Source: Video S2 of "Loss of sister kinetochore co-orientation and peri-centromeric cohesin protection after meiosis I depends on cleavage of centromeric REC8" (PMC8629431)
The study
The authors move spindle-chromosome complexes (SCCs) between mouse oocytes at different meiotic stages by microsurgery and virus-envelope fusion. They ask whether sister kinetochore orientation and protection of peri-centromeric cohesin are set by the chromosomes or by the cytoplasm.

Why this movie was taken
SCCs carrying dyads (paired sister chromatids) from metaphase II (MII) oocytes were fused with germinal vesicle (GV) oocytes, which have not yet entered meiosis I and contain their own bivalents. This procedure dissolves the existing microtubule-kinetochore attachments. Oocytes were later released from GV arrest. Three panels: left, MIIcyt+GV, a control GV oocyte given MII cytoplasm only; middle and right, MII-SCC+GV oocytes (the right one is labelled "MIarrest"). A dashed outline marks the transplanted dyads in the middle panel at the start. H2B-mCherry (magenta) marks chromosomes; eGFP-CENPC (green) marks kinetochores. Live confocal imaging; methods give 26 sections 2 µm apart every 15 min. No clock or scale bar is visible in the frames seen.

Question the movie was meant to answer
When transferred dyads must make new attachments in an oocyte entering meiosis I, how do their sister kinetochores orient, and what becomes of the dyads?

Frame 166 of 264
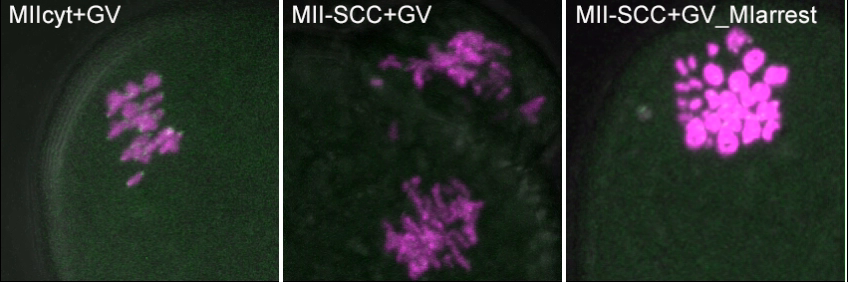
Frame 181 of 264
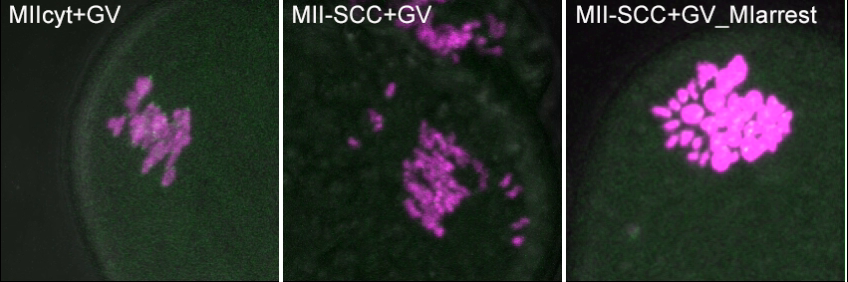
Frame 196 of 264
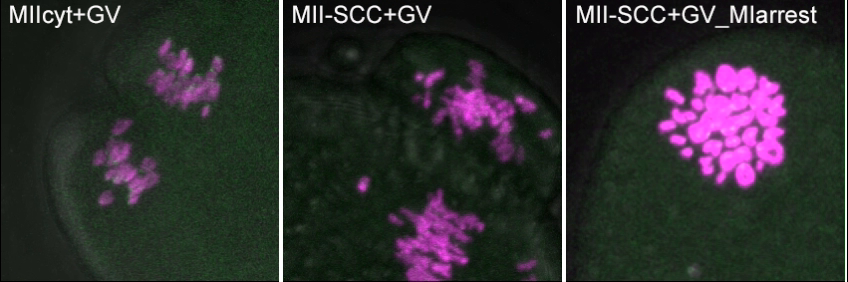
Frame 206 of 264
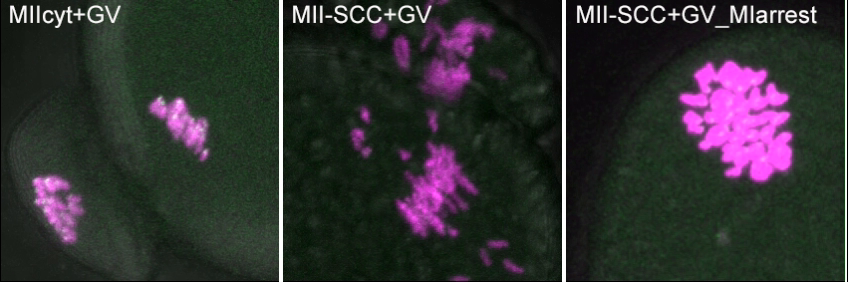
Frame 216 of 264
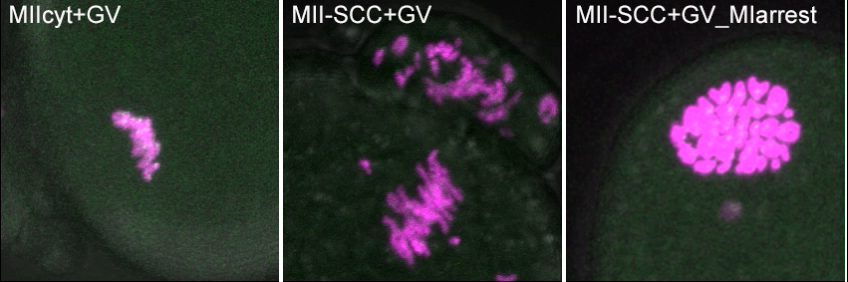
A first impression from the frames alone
Three-tier metaphase II: an aligned plate flanked by small stray chromosomes toward both presumed poles. Seen: after anaphase I the retained set forms a plate of parallel, slender chromosomes. Small short bodies persist off it, both toward the polar body and on the opposite side, through every later sampled frame, and by frame 262 each flank holds a short row. Known: a single chromatid has one functional kinetochore and cannot biorient stably. Inference: the strays are probably donor chromatids from dyads whose sisters came apart, while host dyads in the same cytoplasm align. This points to a property carried by the chromosomes. CENPC is not resolved, so whole uncongressed dyads remain possible.

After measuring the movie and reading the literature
Small chromosomes persist at both spindle ends
In one filmed mouse egg that had been given extra second-division chromosomes, small chromosome bodies, probably separated half-chromosomes, stayed on both sides of the lined-up chromosomes at all 19 time points after the first division, although nothing in the film identifies them directly.

Three tests that the explanation needs cannot be run on this film: which chromosomes are host or guest, how many kinetochores each stray has, and where the spindle poles are. What follows is one oocyte, seen clearly, with an inferred cause.

An egg that receives a second chromosome set already one step ahead in meiosis should end its first division with two kinds of chromosome: host dyads, and guest dyads split into chromatids. The reader saw a plate of chromosomes with small bodies on both sides.

That is real. The panel renews every fifth frame, giving 19 time points from frame 171. Bodies lie on both flanks at 19 of 19, under all 12 segmentation settings tried. The layout is not yet present at frame 157, and the final rows rest on one time point.

Are they guest chromatids? The paper says guest dyads came apart in 5 of 5 such oocytes that divided, and its spreads show single chromatids after a similar transfer. The strays' brightness, 0.023 of the plate, is about half that of dyads in the control egg, but the control gives only 6-8 detections. A further check weakened this argument. Before division, the small bodies that are presumably guest dyads are clearly dimmer than the host bivalents, and the strays do not brighten later. A dim intact dyad could therefore look like a chromatid. I put guest chromatids at 0.7 and intact guest dyads at 0.17.

Other eggs are mixed. The fused egg of Video S1 has off-plate bodies at 18 of 18 time points, but late ones sit mostly on one side. The separated egg in that video ends with almost none in view. The control egg keeps one or two laggards and is filmed only briefly.

The claim that lone chromatids cannot align is untested. Strays hold about 14% of the signal, less than the third expected if all guest chromatids strayed, but dim labelling makes that comparison unsafe. That the behaviour belongs to the chromosomes is the paper's conclusion, and this layout does not test it.

Fig. S1D already prints this oocyte at 780 min with bodies off the plate. The nearest other report opened, PMC3898714, describes lone chromatids moving between spindle ends in mouse zygotes. What is left as new is small: the position and duration of the strays in one oocyte. Separate host and guest labels with a spindle marker would decide their identity.

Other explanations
1. Intact donor dyads that never congressed: about 0.17. For: Fig. S1F marks dyads that failed to join the spindle; donor chromatin is dimmer at metaphase I, so a dim dyad could read 0.023. Against: the paper's 5 of 5 disjunction, and presence on both flanks after a two-way anaphase. 2. Host dyads in slow prometaphase II: about 0.07. For: the control also ends with a laggard. Against: control laggards number 1-2 and read 0.046-0.057, against 0.023; strays persist at 19 of 19 time points beside a plate. 3. Host chromatids from cohesion loss or imaging stress: about 0.05. The paper reports that failed anaphase was seen only when oocytes were imaged; no label separates host from donor. 4. Projection, focus or polar-body overlap: about 0.01 for the whole pattern; far-side bodies lie away from the polar body, though some upper bodies may be of this kind. Strays may also be a mixture.

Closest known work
Nearest: PMC8629431 (opened; source): same oocyte and same conclusion that donor dyads become chromatids; it does not, in the passages read, describe their off-plate position or its duration. PMC3898714 (passages read): in 10 of 11 mouse zygotes, TEV-made chromatids 'continually moved from one end of the spindle to the other'; same failure of lone chromatids to settle, but no dyads are present and the division is mitotic. PMC10923512 (passages read): single-chromatid somatic chromosomes in MII cytoplasm, largely random partition; no live layout in the passages read. PMC5454377 (passages read): misaligned chromosomes in 45% of MII oocytes from old mice against 15% of young, with premature sister separation; fixed cells, different cause. PMC8013787 (passages read): dyads become chromatids on MII activation; layout not found. PMC6680117 (abstract only): over 20% merotelic or lateral attachments at MII. Left as new: only the timing and position of off-plate bodies in one oocyte already pictured in Fig. S1D.

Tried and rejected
CENPC foci on strays: no usable foci; mean green on strays 49 against 33 in surrounding background, possibly the magenta display. Using brightness alone to prove chromatid identity: rejected after donor bodies proved dimmer at metaphase I and strays did not brighten. Using the 14% share to count aligned chromatids: rejected for the same reason. Counting chromosomes in the plate and tracking single strays: prevented by overlap and by jumps between time points. First tight segmentation missed merged and edge bodies; replaced and tested at 12 settings. Taking mmc8 RT-CCTEV as proof that chromatids form a plate: its left set is plate-like, but identity is not shown in that oocyte. Searches found no closer description.

